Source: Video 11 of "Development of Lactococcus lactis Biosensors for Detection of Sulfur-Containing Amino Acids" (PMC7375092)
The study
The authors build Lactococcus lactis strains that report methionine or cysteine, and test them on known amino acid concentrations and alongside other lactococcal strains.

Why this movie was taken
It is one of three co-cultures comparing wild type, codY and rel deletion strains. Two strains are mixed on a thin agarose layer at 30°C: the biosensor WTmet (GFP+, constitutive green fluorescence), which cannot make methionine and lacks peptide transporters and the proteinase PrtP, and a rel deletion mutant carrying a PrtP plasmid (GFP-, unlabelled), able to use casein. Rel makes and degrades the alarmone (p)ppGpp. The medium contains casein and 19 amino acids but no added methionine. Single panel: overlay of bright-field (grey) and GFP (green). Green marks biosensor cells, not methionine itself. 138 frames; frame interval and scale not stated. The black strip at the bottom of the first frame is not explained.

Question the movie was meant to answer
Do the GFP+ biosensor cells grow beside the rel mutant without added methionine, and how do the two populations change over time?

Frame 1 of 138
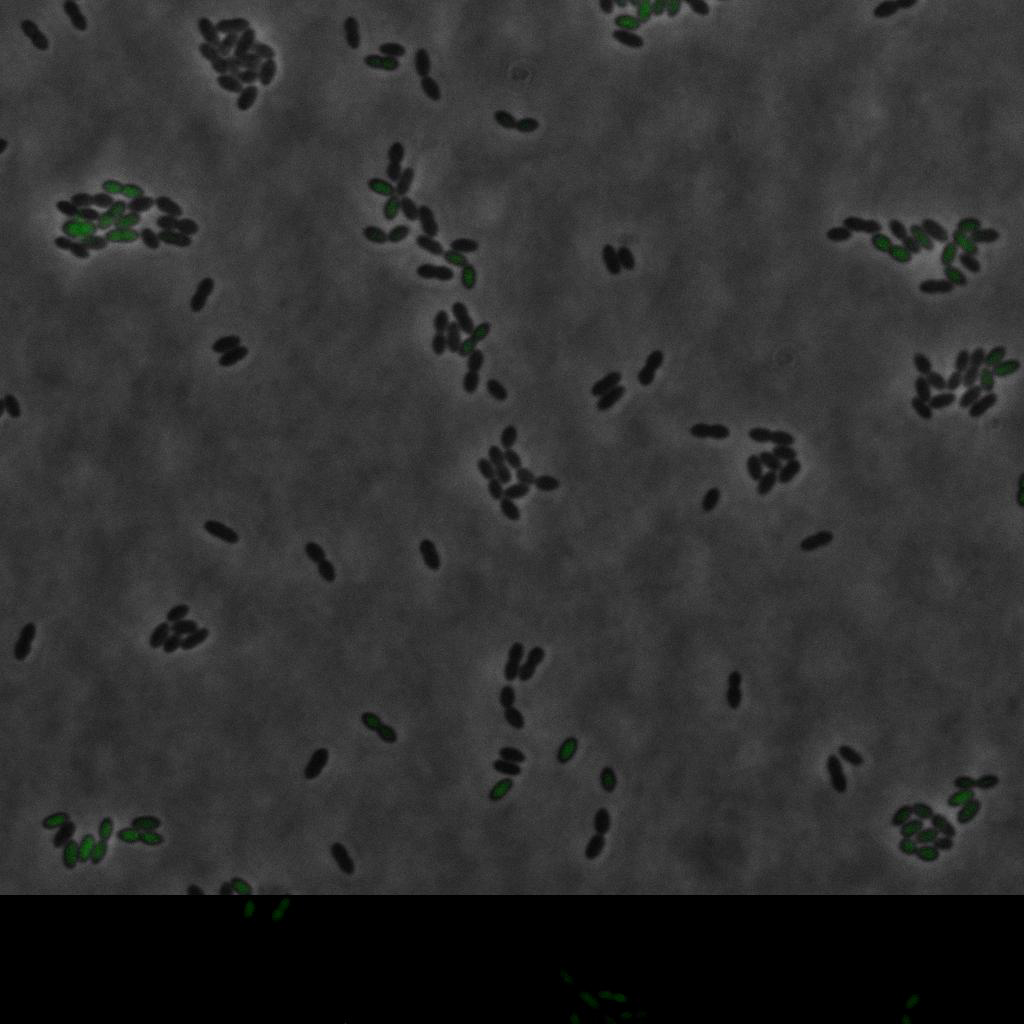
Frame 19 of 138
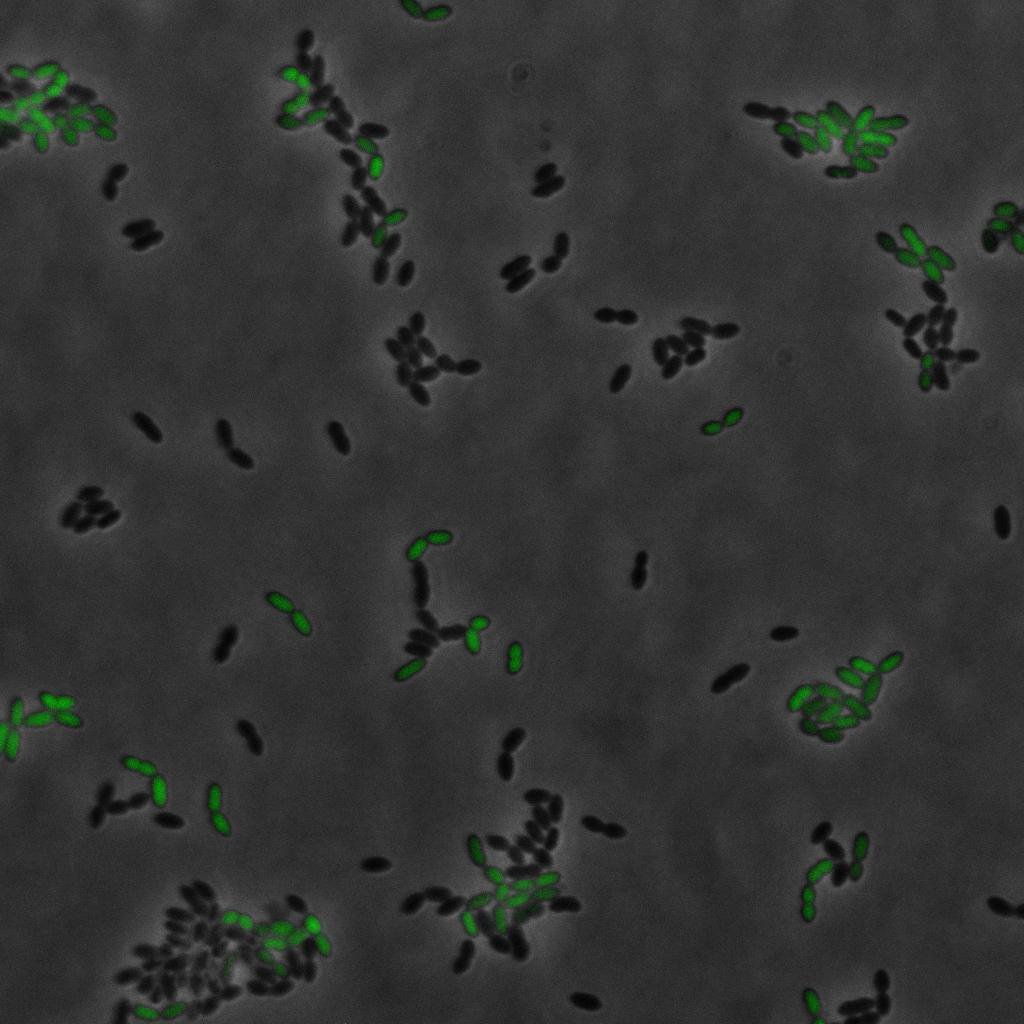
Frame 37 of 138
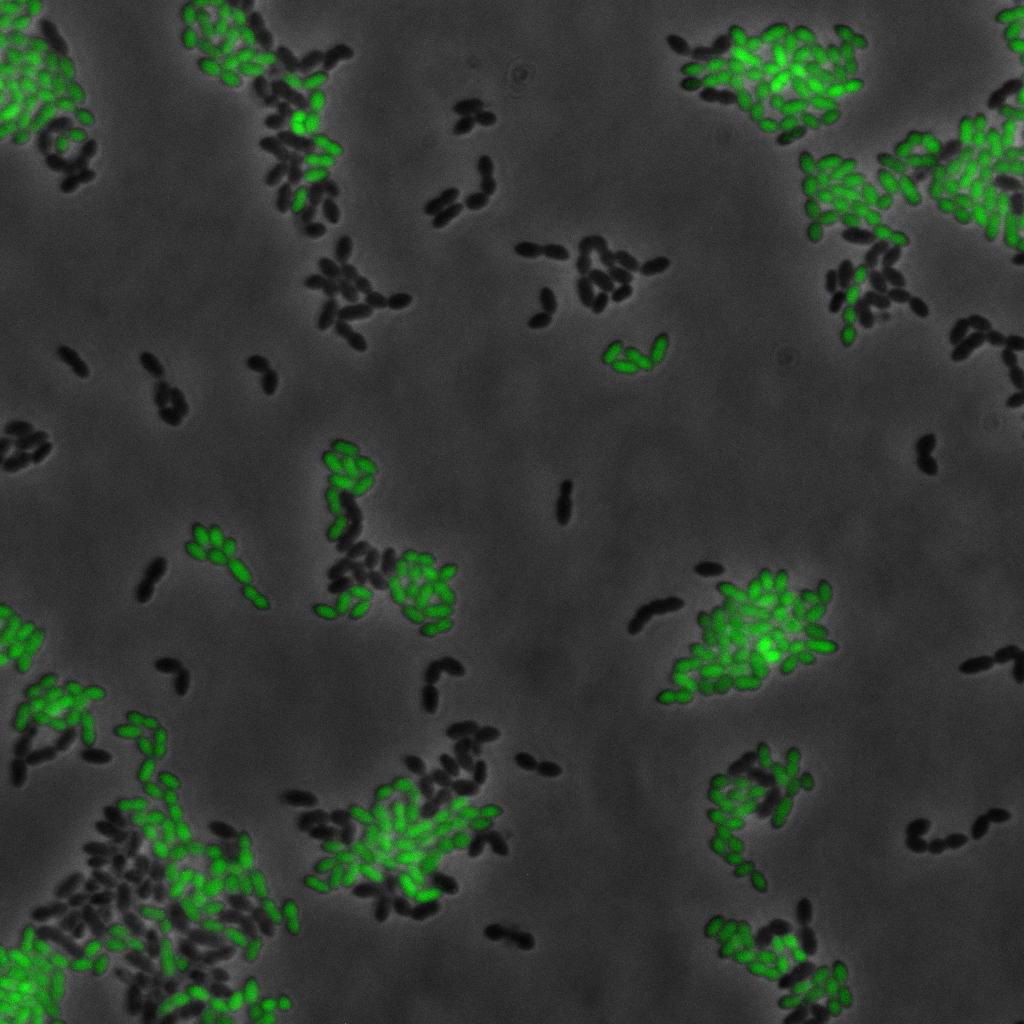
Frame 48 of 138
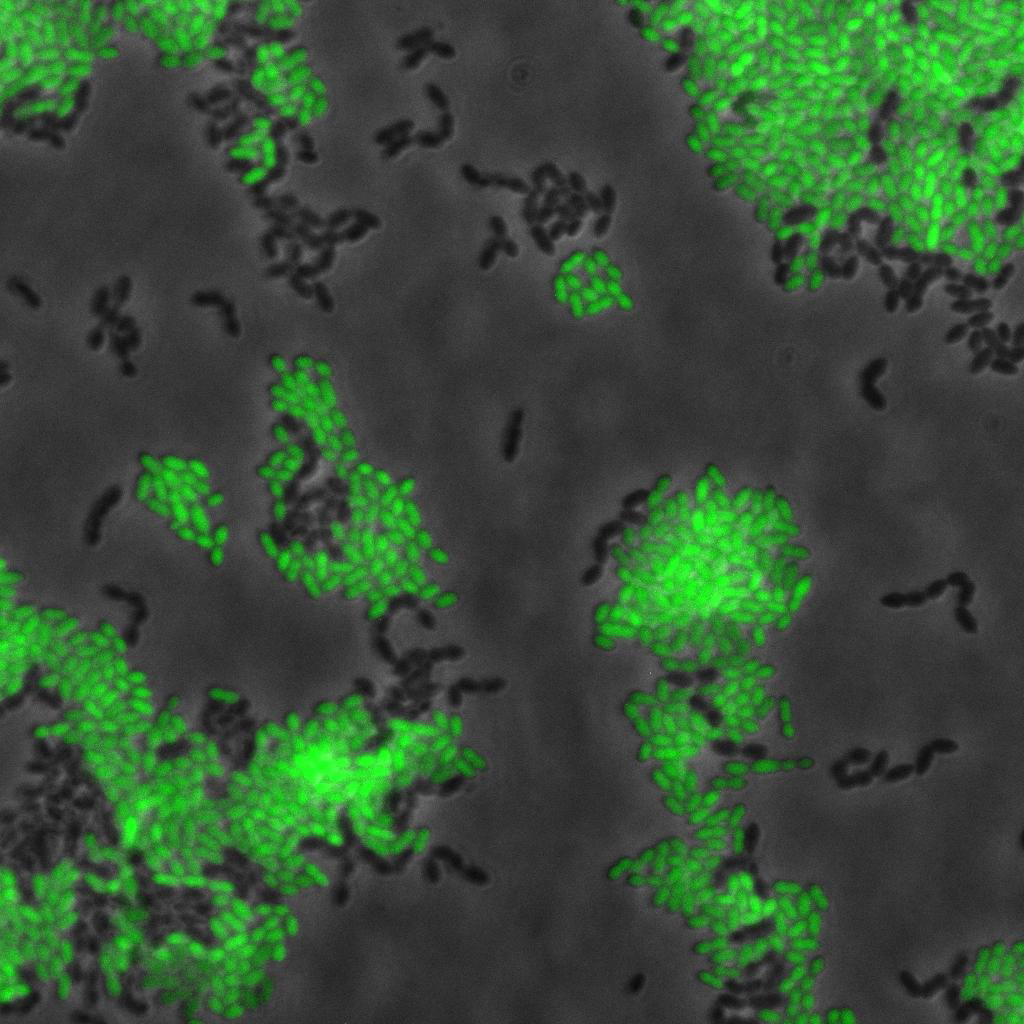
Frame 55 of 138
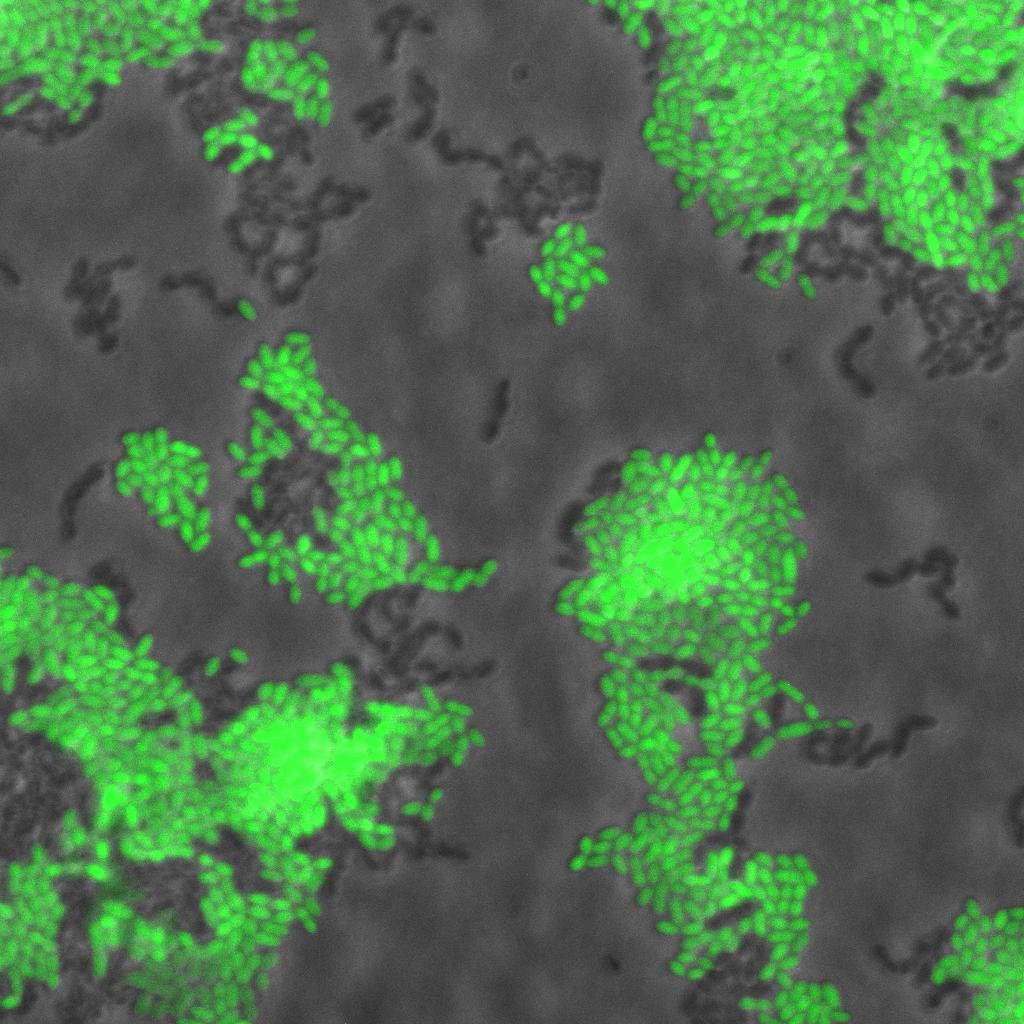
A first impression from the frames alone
The methionine-dependent biosensor leaves lag and dominates before its supposed provider grows. Frames show GFP+ pairs elongating and dividing by frames 16-24 and forming colonies by 36-48, while most rel cells keep nearly the same number until about frames 28-36. A dependent strain outgrowing its partner is the reverse of simple feeding by a growing provider. Possible explanations (inference) are that slow rel cells release methionine because they use little of it, that casein cutting continues without growth, that rel cells make methionine themselves and leak it (only the biosensor is stated to be unable to make it), or that medium traces go unconsumed. The notes favour casein as the source, but nothing in the frames shows where the methionine comes from.

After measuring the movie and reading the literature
Methionine-dependent bacteria outgrow the slow partner beside them
In one filmed mixture, glowing bacteria that depend on outside methionine multiplied about eight- to tenfold (two of two colonies followed to the end of the measured period) while all ten partner cells or clusters followed as long grew threefold or less; why the partner supports them was not tested.

What could not be tested comes first. There is no movie of the biosensor alone, without casein, or beside a rel strain lacking PrtP, so the cause of biosensor growth cannot be settled here. 

The growth order itself is real. After a shared lag of about ten frames, biosensor cells elongate, divide and form colonies while rel cells mostly creep. Two of two isolated biosensor objects followed to frame 48 grew 8.3x and 9.9x; ten of ten rel objects followed as long ended at 3.0x or less. Median rates were 0.90 and 0.18 doublings per 10 frames (n=4 and 22). GFP brightening inflates the exact fold by an unmeasured amount, but divisions are visible. The reader's wording is slightly strong: about five of 22 rel objects were static, and three of ten had at least doubled by frame 48. 

In the other movies, the biosensor also leads beside codY early on and NCDO176, with WW4 in the same direction on very few objects. It fails beside WT PrtP+ and SK11, which grow fast. That suggested that slow partners feed well because they use little methionine. The data only weakly support such a rule. Over six pairings the rank correlation is about -0.49 and not significant; among the four feeding pairings it is positive, with NCDO176 slowest yet feeding least. Beside codY in frames 20-48, the biosensor stalls although its partner is slow. 

Casein-derived methionine released by rel remains the expected source: medium alone gave none detectable and rel supernatant 0.009-0.011 mM, and MG1363 is stated to be an auxotroph. Whether rel releases more, uses less, or both is open. Supernatants are net values from grown cultures. Unused traces are unlikely but not excluded, since most tracked biosensors beside WT still grew 1.4-1.9x. 

The source paper reports the outcome, and Figure 5 shows sparse rel cells among green colonies; it gives no partner growth rates and does not discuss consumption. Its rel '0 h' panel looks like frames 16-20, by eye. In principle, growth on products of a non-growing donor is already described, as is feeding of non-proteolytic by proteolytic lactic bacteria. What is left is the measured growth order in this pairing and a modest caution about reading biosensor growth as secretion. Deciding tests: the biosensor alone on this agarose, and methionine released per cell by growing and arrested rel and WT PrtP+ cells.

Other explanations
1. Higher secretion by rel and codY, the authors' overflow proposal, with slow growth incidental: about 0.35. For: supernatant values and the positive trend within the four feeding pairings. Against: supernatant concentrations are net of consumption, so the two cannot be separated. 
2. Traces or carry-over left unused by slow partners: about 0.12. For: most tracked WT-side biosensors still grew 1.4-1.9x, several of them 1.3-1.4x in the first nine frames, while a few did not grow; codY biosensors plateau. Against: medium ND; 0.0005-0.001 mM gives only OD 0.003-0.017. Plate limits do not transfer exactly to sparse cells on agarose. 
3. Uptake of small peptides by the biosensor: about 0.05, not tested; the related GFP strain is listed Opp-, DtpT-, Dpp+. 
4. Lysis of rel cells: <0.05, not assayed; no loss noticed, though a few objects shrank to 0.89-0.94x. 
5. Methionine synthesis by rel: <0.03, stated auxotroph. 
Imaging artefact as the cause of the growth difference: rejected for direction, not for exact fold.

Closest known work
Nearest result: PMC7375092 (opened, source), same strains and same outcome; left over are the per-object growth rates and growth order. 
Nearest principle: PMC10976475 (opened, passages) notes that non-growing E. coli in nitrogen-starved co-culture steadily supplied organic acids on which R. palustris grew (earlier work cited there). Differs in organisms, metabolite and absence of a protease; there the donor was shown to be non-growing. 
PMC8789265 (opened, passages): proteolytic lactic bacteria feed non-proteolytic ones on caseins and lupin proteins, some donors not, despite similar proteolysis; the three donors had the same growth kinetics alone and in co-culture. Differs in strains, readout and peptide use. 
PMC10504361 (opened, passages): producer supernatants support <0.2 auxotroph cells per producer except for Trp; lysates of phage-infected cells support more. 
PMC7163014 (opened): genomes of amino-acid-secreting L. lactis; no co-culture. 
PMC7117943, PMC5660601: abstracts only.

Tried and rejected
General inverse rule between partner growth and biosensor growth: my first version leaned on it; withdrawn, since it is not significant over six pairings and the sign is opposite within the four feeding ones. 'Biosensors stall only beside fast partners': withdrawn, codY frames 20-48 contradict it. Whole-field area as growth measure: rejected, brightening and overlap. First tracker on the main movie kept 1 track because a +/-90 px limit missed the jump at frame 10; replaced in a check. Not tested: distance dependence (only 4 usable biosensor tracks, and a small molecule should mix across the field within seconds to minutes), lysis, halo correction, IPLA838. Eight literature searches; the rel search returned mostly other genera, so absence of a match is weak evidence.

